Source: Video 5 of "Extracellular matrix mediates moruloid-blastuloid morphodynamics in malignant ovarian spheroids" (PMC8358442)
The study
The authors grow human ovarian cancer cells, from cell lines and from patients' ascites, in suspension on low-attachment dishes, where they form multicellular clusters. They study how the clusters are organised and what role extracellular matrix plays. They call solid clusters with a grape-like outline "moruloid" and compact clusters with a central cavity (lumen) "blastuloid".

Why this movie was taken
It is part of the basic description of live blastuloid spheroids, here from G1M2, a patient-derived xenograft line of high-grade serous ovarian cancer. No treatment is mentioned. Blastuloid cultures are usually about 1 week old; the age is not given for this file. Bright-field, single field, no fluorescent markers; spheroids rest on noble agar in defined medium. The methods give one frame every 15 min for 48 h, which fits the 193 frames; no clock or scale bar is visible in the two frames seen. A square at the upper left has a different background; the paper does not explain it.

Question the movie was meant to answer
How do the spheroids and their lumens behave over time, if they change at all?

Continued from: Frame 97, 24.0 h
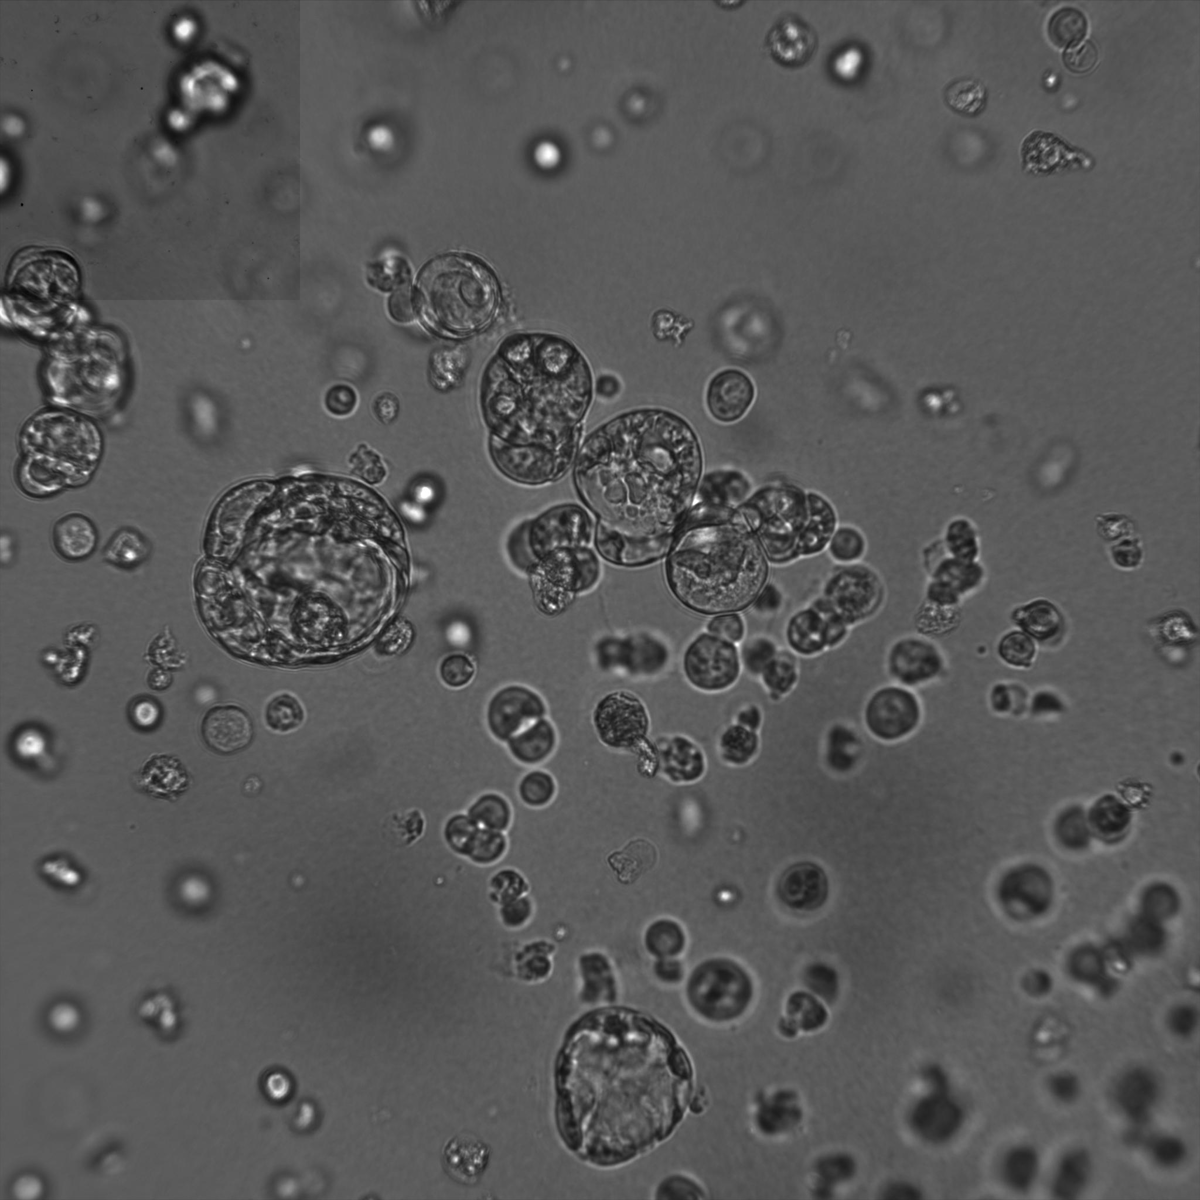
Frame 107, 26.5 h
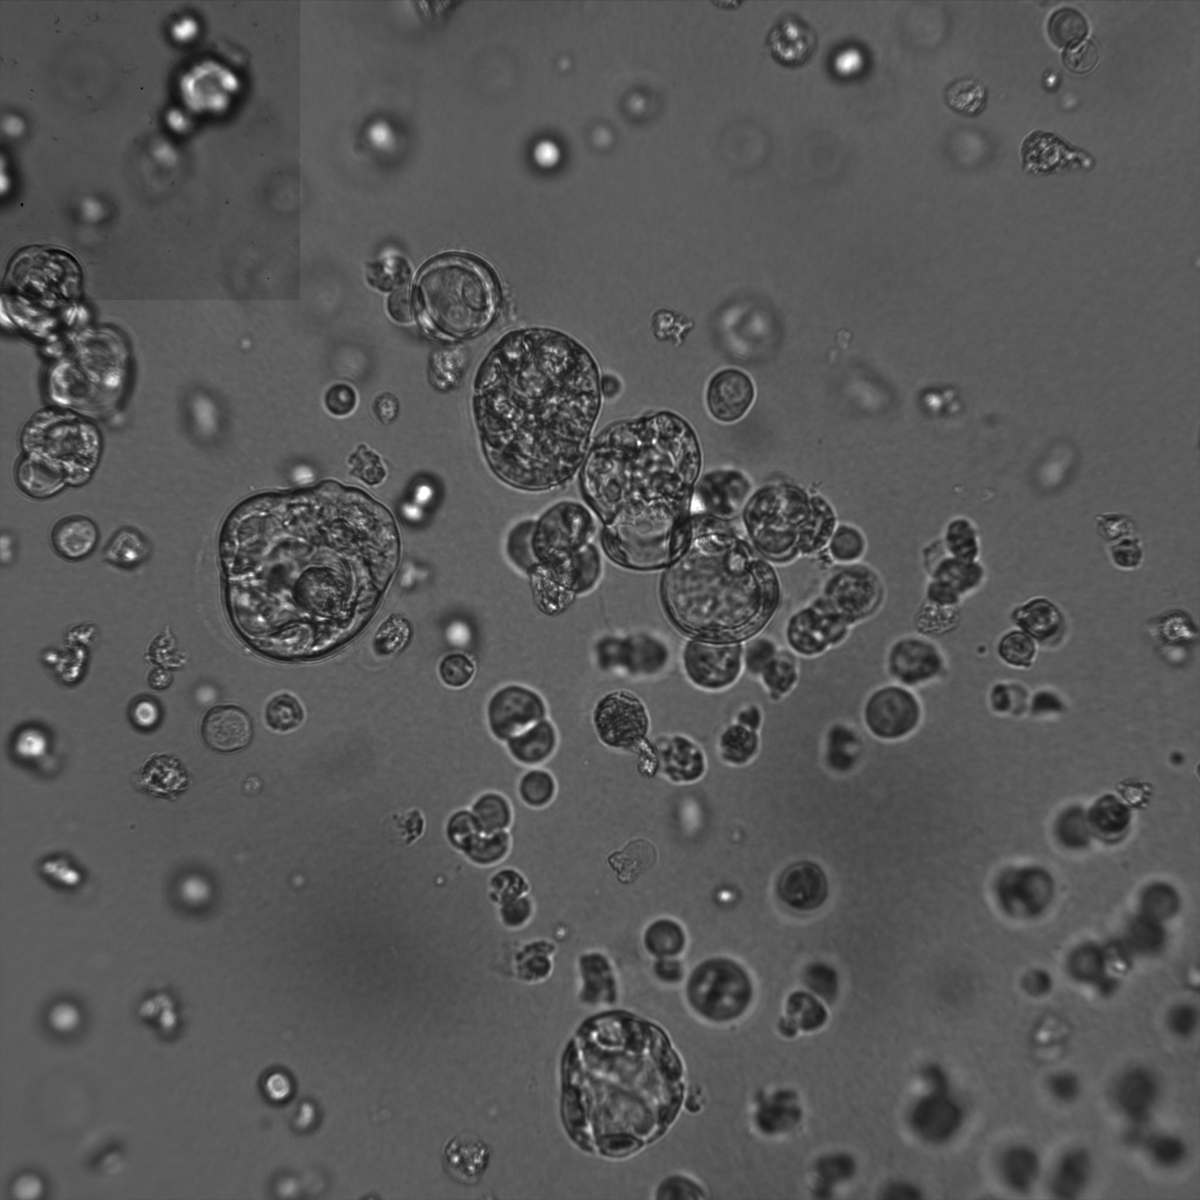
The large blastuloid fails again after another full inflation, and its neighbours continue on separate schedules. It still holds its broad lumen at 25.2 h, but one frame later, at 25.5 h, it is about 20% narrower, nearly half its volume if depth follows. The open cavity gives way to crowded cells and a rim of bulging lobes; a slight regain by 26.2 h is lost again by 26.5 h, so the wall has not resealed for good. Rapid lumen escape with wall recoil remains the likeliest cause. A small cell clump that had touched the rim stays put while the wall retracts from it, so it was only weakly attached.

The collapsed central blastuloid recovers, widening by 15–20% as a smooth double contour forms around a paler interior; its wall has probably resealed. Its partner becomes notched and waisted, with granular cells crowded away from a clearer compartment, perhaps through a partial leak or rearrangement.

The spheroid above them widens by about 15% and its dividing groove disappears. Fluid uptake therefore now seems likelier than the compaction I proposed at 16.5 h, at least for this stage. The lowest spheroid narrows by about 10%, mostly before 24.8 h.

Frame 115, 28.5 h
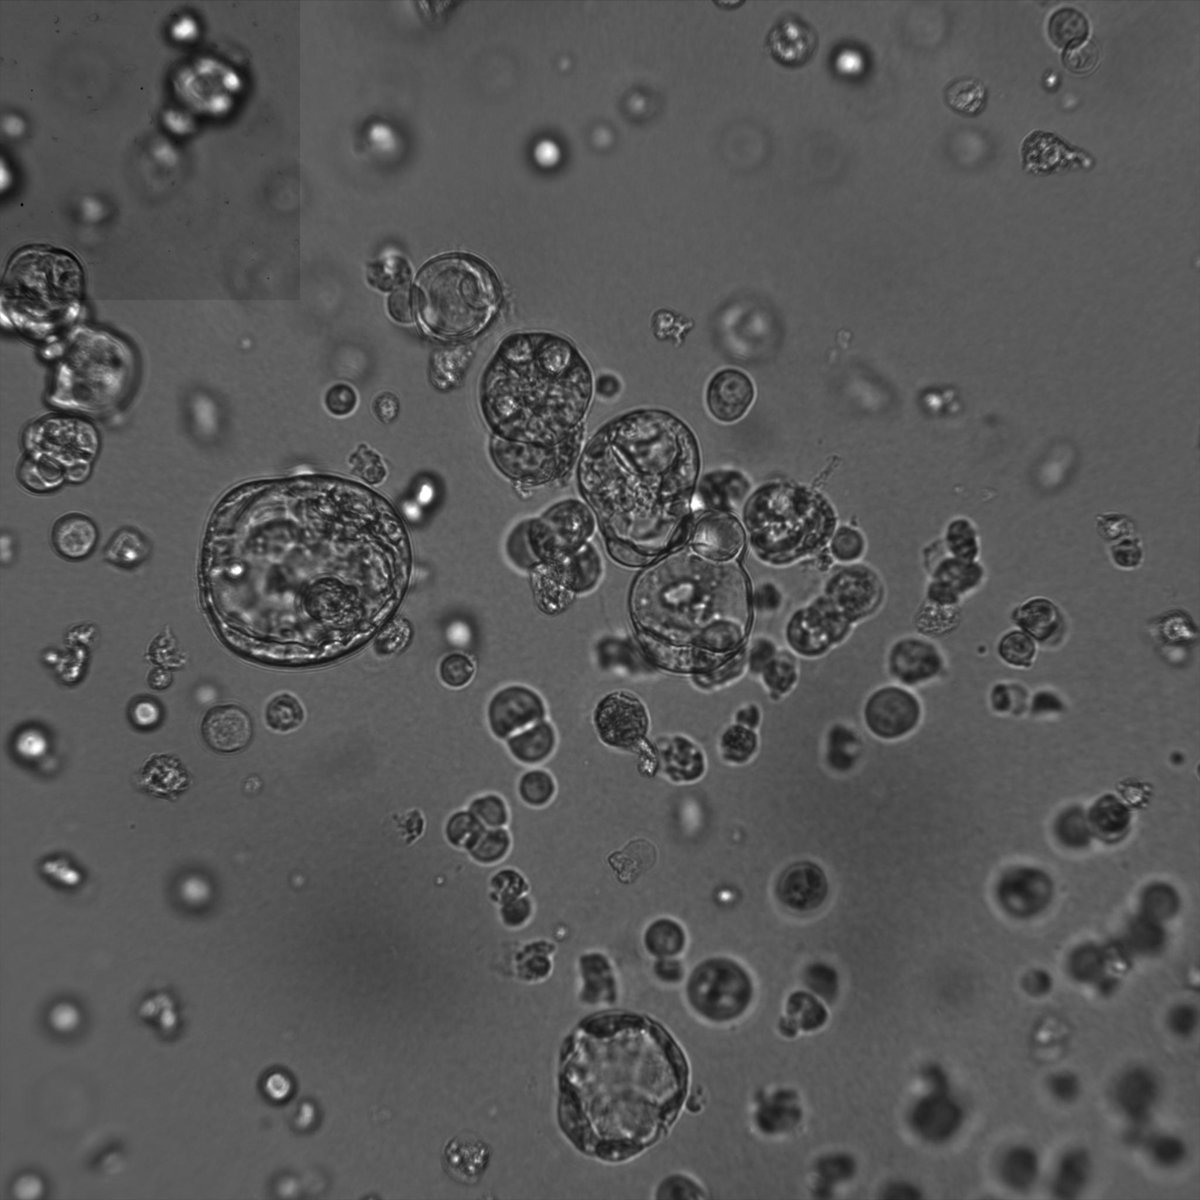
The large blastuloid refills again, while the spheroid above the central pair now appears to leak. The large one widens by 15–20%, mostly by 27.8 h, and its bulging lobes flatten into a smooth double contour, so its wall has probably resealed and regained tension.

The spheroid above keeps its size until 27.2 h, then narrows by roughly 10% by 27.5 h. Its dividing groove returns, separating a lower lobe, and ragged material appears along that lobe's edge. This reversal supports my fluid-uptake reading at 26.5 h, with the groove reopening as pressure falls; the fringe could be exposed matrix or shed debris.

The central blastuloid keeps about the same width but shifts away from its partner by 28.5 h, as a clear, round vesicle appears between them. This may be wall bulging outward under lumen pressure, though a turning side compartment is possible. The partner becomes less waisted as its clear compartment shrinks, still without evident fusion. The lowest spheroid widens only about 5%, with cells along its edge.

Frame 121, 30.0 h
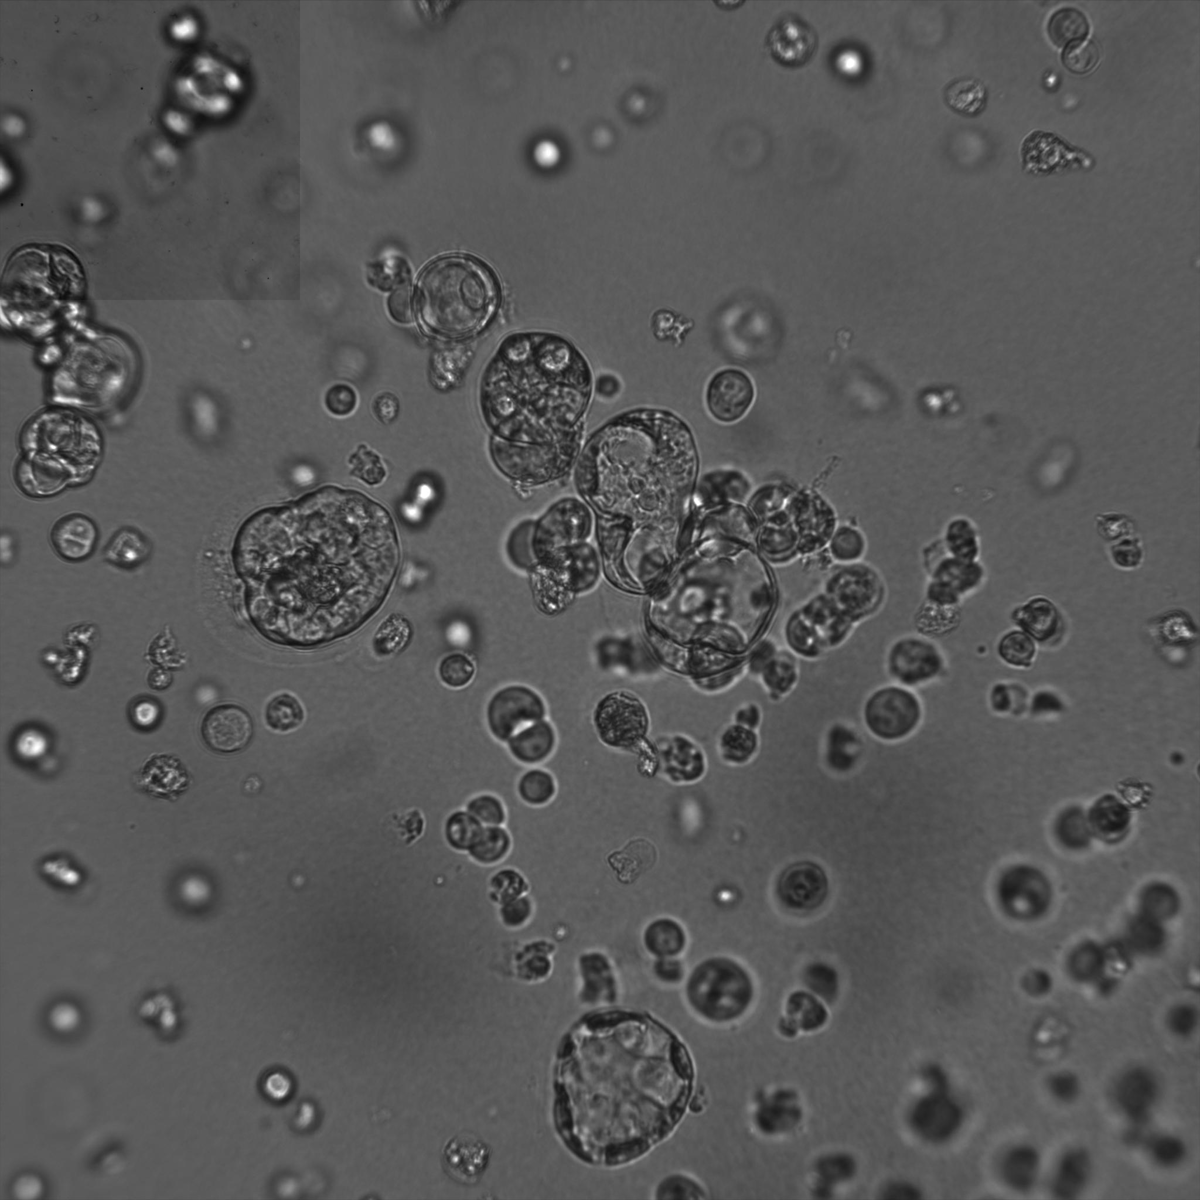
The large blastuloid ruptures again, as abruptly as at 14.2 and 25.5 h. It holds its taut double contour through 29.8 h, and one frame later, at 30.0 h, it is nearly 15% narrower and about 15% shorter, and smaller still along its short axis. If depth shrank similarly, nearly half its volume went within 15 minutes, too fast for cell loss by death, so lumen fluid very probably escaped while the wall recoiled. Cells crowd the former lumen behind a notched rim. Granular material now lies free just outside the notched side, away from the central blastuloid. Some of it already lined that rim at 29.8 h, so residue left as the wall withdrew explains at least part of it, and faint arcs near the old rim fit this; expelled lumen contents could add to it.

The partner elongates toward the central blastuloid as two rounded clear compartments appear at its ends, probably local fluid pockets, though turning could expose them. The central blastuloid shifts slightly and widens by 5–10%, as does the lowest spheroid, whose edge cells look flattened, consistent with filling. The central pair overlap in projection, without evident fusion.

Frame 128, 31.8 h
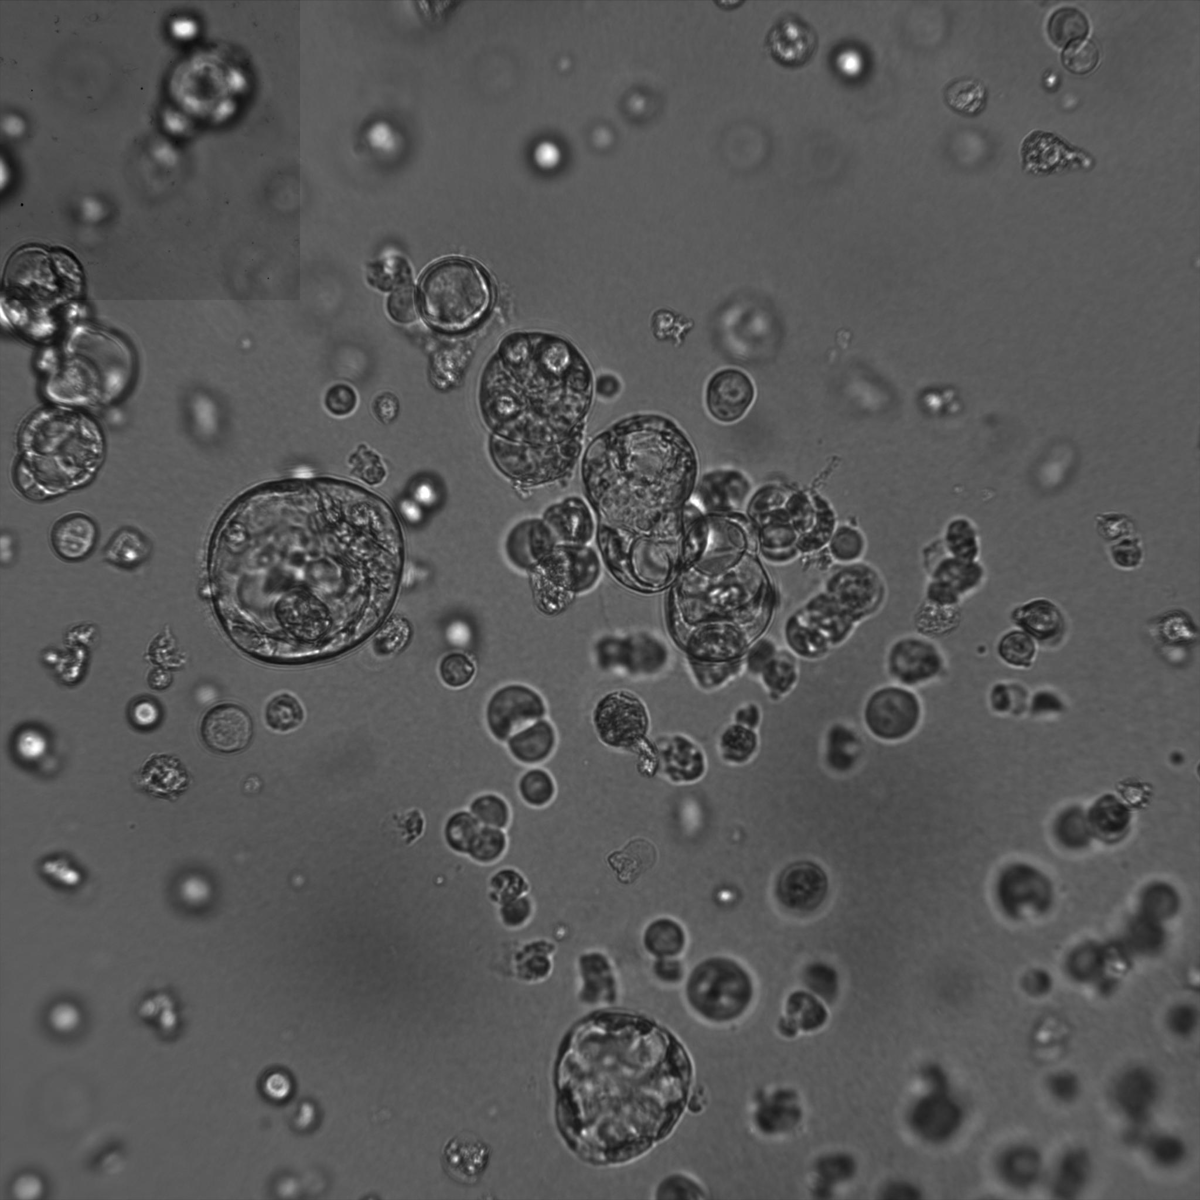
The large blastuloid reseals and refills, while the central one fills further and then leaks, again out of step. The large one stays slack and notched until about 30.5 h, then rounds up steadily, ending about 10% wider and 15% taller. Its notches disappear and a taut double contour surrounds reopened clear space, with a compact cell mass still inside. The half-hour pause may be the time needed to close the breach before fluid can accumulate. The wall advances back over the granular residue, so how much of that came from the lumen stays unresolved.

The central blastuloid widens by roughly a fifth until 31.0 h, bulging beneath its partner, then loses about a quarter of its width by 31.5 h and crowds its cells, while a clear side compartment remains; a partial leak with wall recoil is likely. Its partner becomes waisted, still unfused.

A small, thin-walled hollow spheroid above them narrows by about 15–20% between 30.2 and 30.5 h, and its wall thickens. Rapid deflation therefore probably does not require a large lumen. The lowest spheroid keeps its size.

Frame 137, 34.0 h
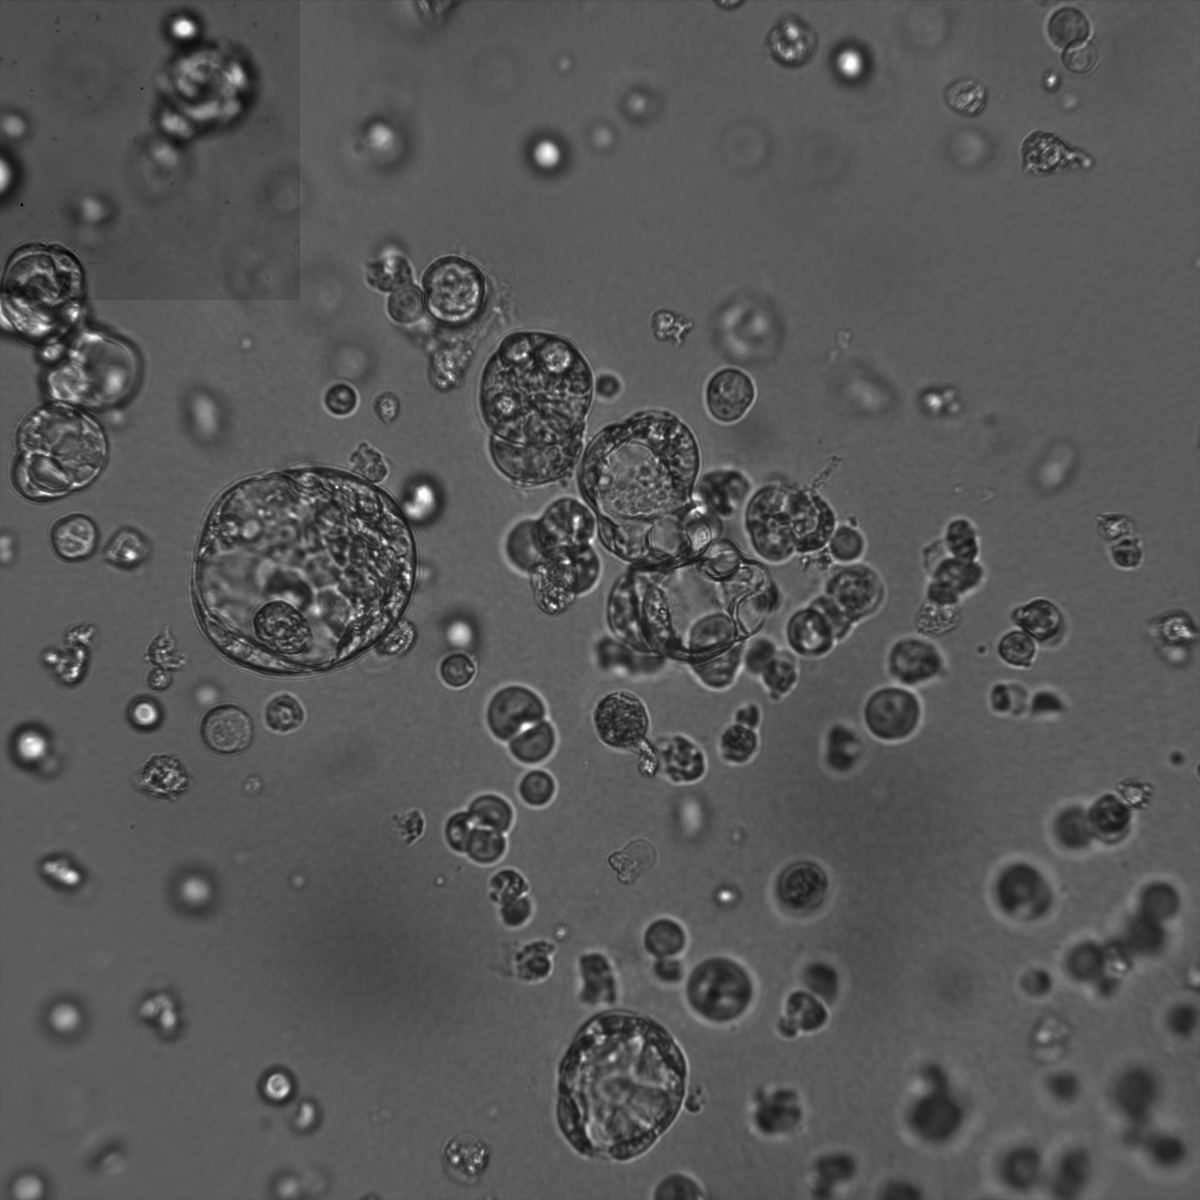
Filling and leaking again run side by side in neighbouring spheroids. The large blastuloid keeps filling without a clear drop, gaining about 10% in width and in height. Its double contour stays taut while cobblestone-like cells, probably wall seen face-on, spread across one side, and the compact inner mass survives.

The smaller partner, which lies beside the grooved spheroid, sags and indents until about 32.5 h. By 33.2 h it is round again, with a pale lumen inside a thick cell layer, so its leak has probably resealed. The central blastuloid below it changes abruptly between 33.5 and 34.0 h: its stacked compartments give way to a broad clear cavity lying crosswise. The compartments may have merged, but the body may have turned; the pair show no clear fusion.

The small hollow spheroid refills by 33.0 h and then deflates again, by about a fifth by 34.0 h, and crowded cells replace its clear interior. The lowest spheroid loses about 10% of its width between 32.5 and 32.8 h, then partly recovers, consistent with a brief leak.

